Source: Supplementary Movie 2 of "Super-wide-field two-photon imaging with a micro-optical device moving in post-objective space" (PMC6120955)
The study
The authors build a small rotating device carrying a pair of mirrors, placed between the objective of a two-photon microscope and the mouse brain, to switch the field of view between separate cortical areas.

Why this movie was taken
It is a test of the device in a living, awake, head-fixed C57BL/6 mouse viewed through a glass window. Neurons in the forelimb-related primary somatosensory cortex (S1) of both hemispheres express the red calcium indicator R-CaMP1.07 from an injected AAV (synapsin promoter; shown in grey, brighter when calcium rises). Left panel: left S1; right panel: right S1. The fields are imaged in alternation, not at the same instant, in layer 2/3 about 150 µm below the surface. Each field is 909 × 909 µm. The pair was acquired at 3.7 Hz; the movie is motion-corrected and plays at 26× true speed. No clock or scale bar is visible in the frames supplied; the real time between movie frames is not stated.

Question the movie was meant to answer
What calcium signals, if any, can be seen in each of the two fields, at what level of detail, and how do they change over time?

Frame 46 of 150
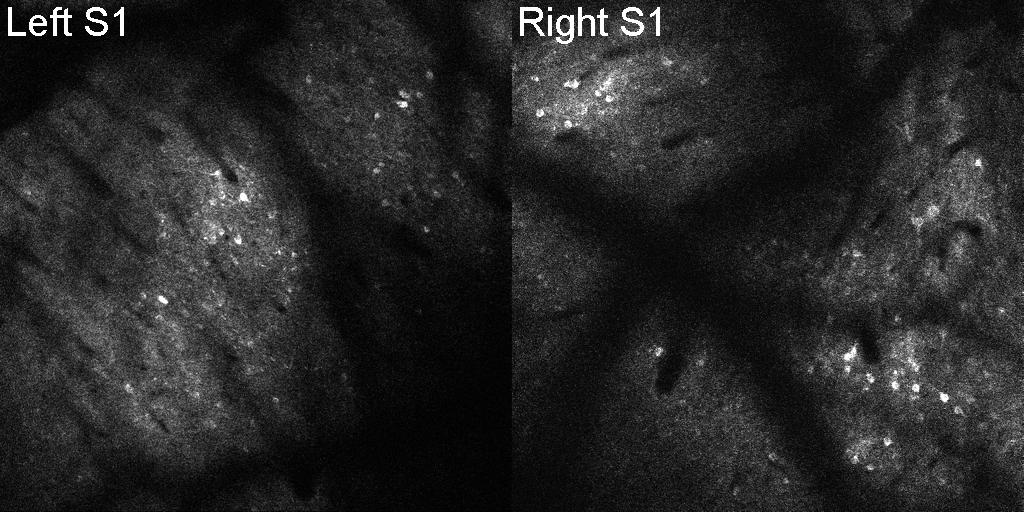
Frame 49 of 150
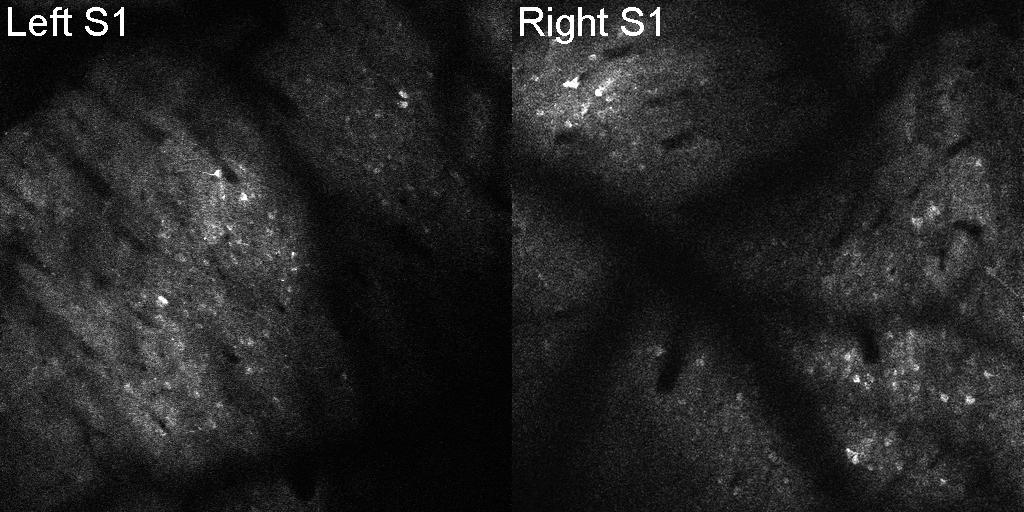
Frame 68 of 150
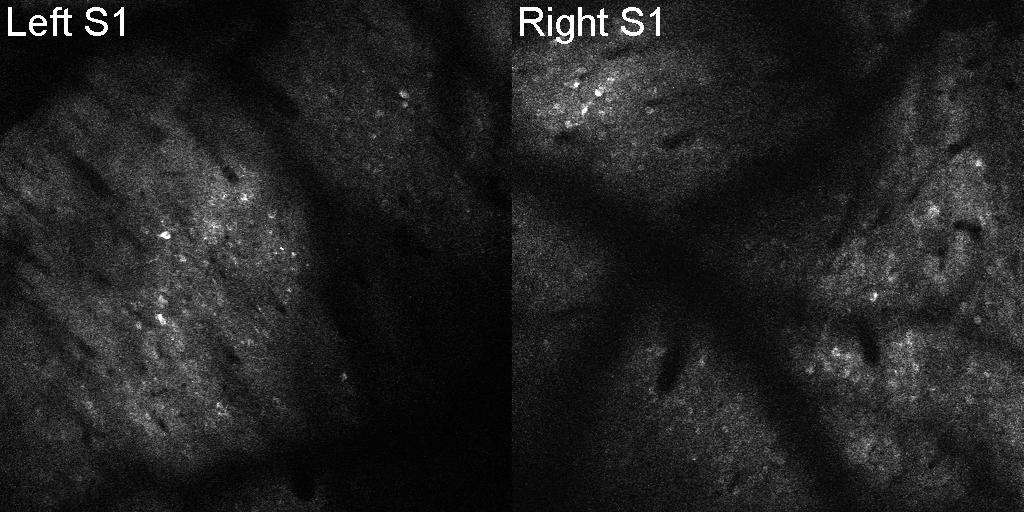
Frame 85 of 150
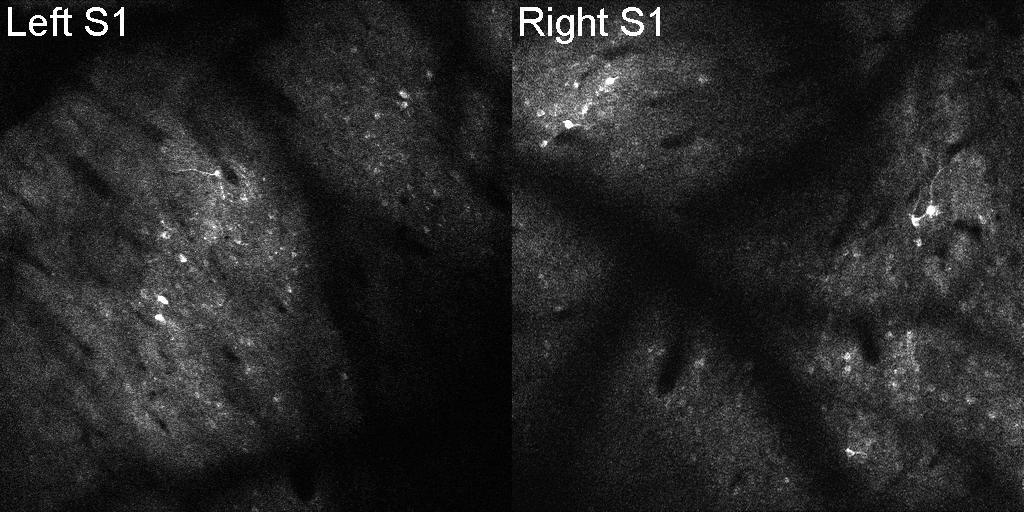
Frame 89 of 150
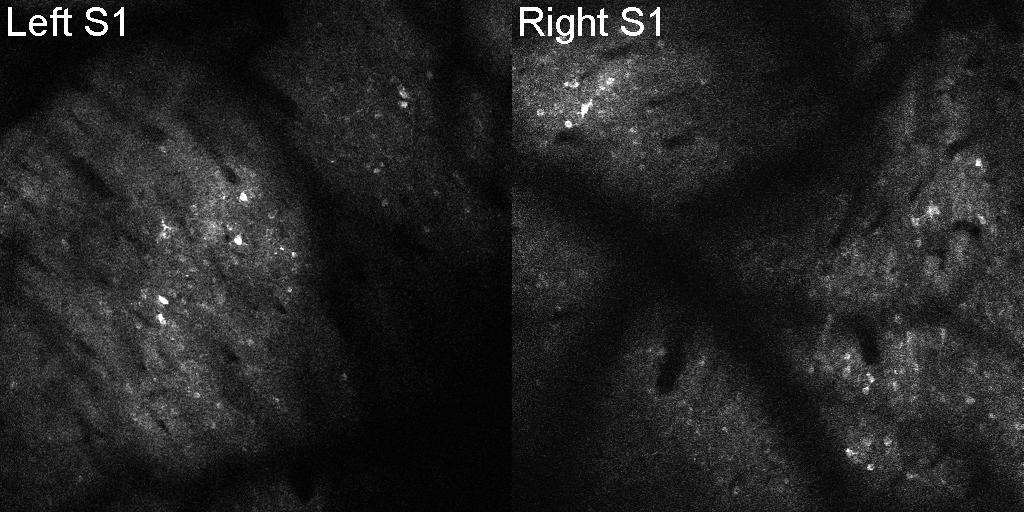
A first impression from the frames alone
Joint bouts recur in both hemispheres and recruit overlapping cells. Seen (and counted in the earlier notes): activity rises and falls together in both fields near 46, 62, 87 and 109, with shared lows near 74 and 92-94. The same sites are over-represented from bout to bout, while vessels hold still. Known: movement and arousal modulate both hemispheres, and mouse S1 callosal axons end mainly near the S2 border. Inference: a slow bilateral signal engages a preferred subset of neurons. The gaps (about 16, 25 and 22 frames) are of similar order, but four events cannot establish a rhythm. Real time per movie frame is unstated. 26x playback of 3.7 Hz data shown one-to-one would need about 96 frames per second, so each movie frame probably covers several acquired frames, and the bouts may be slower than the frame count suggests. Both hemispheres were injected, so part of the glow in one field could also come from labelled axons of the other.

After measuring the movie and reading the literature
Both touch cortices brighten together, re-using cells
In one recording from one awake mouse, the left and right forelimb touch areas became active together in four unevenly spaced bouts, and 18 of 240 sampled cells joined all four, where about 8 would be expected from busy cells and busy moments alone.

What cannot be settled comes first: no pupil, whisker or limb record accompanies this movie, so the cause of the bouts is untested, and no second bilateral movie exists here to repeat it.

The joint bouts themselves are in the pixels. Both forelimb S1 fields brighten together, but they share one laser and detector and dark areas follow too, so I asked about cells. After regressing local neuropil from 240 soma-sized spots, active-cell counts co-vary across hemispheres: r = 0.58 in frames 1-112 and 0.66 in 40-111, above every circular shift. A planted common gain reproduced the glow correlation (0.47) but not the cell-count correlation (-0.04). Controlling for residual shift and image structure leaves 0.61-0.70. Against this, a cruder cell/neuropil ratio is borderline (0.29) and its counts do not correlate significantly.

An automatic picker returned the reader's four bouts, 46, 62, 87 and 109. They are unequal, 109 being weak on the right, and not rhythmic (p 0.34).

Do the same cells return? Mostly, busy cells recur because they are busy. Preserving every cell's rate and every window's size, chance gives 166 shared cell-pairs; the movie has 208, and 18 of 240 cells join all four bouts against 7.8. Among 1,001 spaced window sets the four bouts rank first, and none of 306 bout-free sets reaches significance. Yet the excess is modest: one bout pair (62-87) shows little, left-chosen peaks show none, a fifth peak weakens it, and in single fields the three-or-more count is not significant at the lower threshold. Early membership predicts the stronger epoch at 116-136 weakly (0.13, 0.26), or negatively on the left by the ratio measure (-0.20). A single preferred subset is too simple; graded coupling or several patterns fit better.

At bouts strong rises are common and strong falls nearly absent, which argues against focus change, though 26 cells show weak bout-locked falls.

Playback arithmetic implies about 2.7 s per frame and bouts 40-70 s apart (inference), a timescale on which arousal and movement shape cortex. Callosal drive cannot be told from common input.

Fig. 4g plots 12 traces per hemisphere; the text read has no left-right analysis of S1. Bilateral fluctuation strong in S1 (PMC6510533), stable neuron-by-neuron arousal coupling (PMC6458908) and bilateral two-photon groups tied to movement (PMC11136495) are known. This is a cellular example of a known phenomenon in one animal.

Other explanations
1. Shared laser, detector or background fluctuation (about 10% as main cause; it may add a little). For: dark regions follow bright tissue (r 0.65 between fields), and partialling out the darkest left region lowers whole-field r from 0.56 to 0.22, though that region may hold tissue signal. Against: a planted common gain, with true alignment broken, gives neuropil r 0.47 but event-count r -0.04; regional changes are unequal. Whole-field glow alone is weak evidence.

2. Axial brain motion (about 7%). For: structure correlation falls jointly in the late epoch (left-right r 0.62 over all frames), and 26 of 240 cells show weak bout-locked falls, more than the roughly 6 expected from the 5% tail, if shifted-time rates apply to falls too. Against: strong falls are nearly absent; in frames 1-112 structure is uncorrelated between fields (r 0.00) and not consistently lower at bouts (z -1.2 to 1.3). The weak falls could also be over-subtracted neuropil or cells coupled negatively to the shared signal.

3. Overlap from always-busy cells. Explains most of it (166 of 208 shared pairs), not all.

4. Labelled callosal axons carrying one side's signal into the other's glow: untestable, both sides express the indicator.

5. Direct callosal drive rather than common input: not separable at about 2.7 s per frame; the lag curve is broad around zero.

6. Regular slow oscillation: not supported, p 0.34.

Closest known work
Nearest: PMC11136495 (opened at passages): bilateral two-photon mesoscope; large neuron groups across cortex align with spontaneous movement and arousal, including upper-limb S1. It has the behaviour this movie lacks. Left as new: only the bout-to-bout identity count in homotopic forelimb S1 (18 of 240 cells in all four bouts); I saw no such test in the passages read.
PMC6510533 (opened at passages): widefield imaging; ongoing activity largely bilateral, particularly strong in S1. No single cells.
PMC8253780 (opened at passages): paired recordings in both barrel cortices of awake mice; correlated activity with a seconds-long component, reduced in whisking. Electrophysiology, faster timescale.
PMC6458908 (opened at passages): infraslow firing follows arousal, with stable coupling per neuron and some neurons negatively coupled. mPFC, one site.
PMC10592480 (opened at passages): bilaterally symmetric fluctuations in awake rest, red indicator, widefield.
PMC8376248 (abstract only): stable layer 2/3 ensembles in V1, one area.

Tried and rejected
Whole-field brightness as proof: rejected, because planted gain mimics it. Raw top-20% brightness overlap: looks high (0.64) but joint shifts give 0.57-0.63. Cell/neuropil ratio: rejected as main measure because rising neuropil pushes it down; its weaker result is reported. Quiet-frame and joint-shift overlap nulls: too lenient, since they do not match bout size; replaced by margin-preserving and re-picked nulls, the former calibrated on 1,001 window sets. Some re-picked surrogates for frames 1-40 returned undefined values, so p-values there are not used. Rhythm: rejected. A check returned no output and was rerun as 31. Spots were chosen by activity over the whole movie and are not the authors' CNMF components; the movie is 8-bit and probably time-averaged (inferred from playback); several p-values sit at their floor.

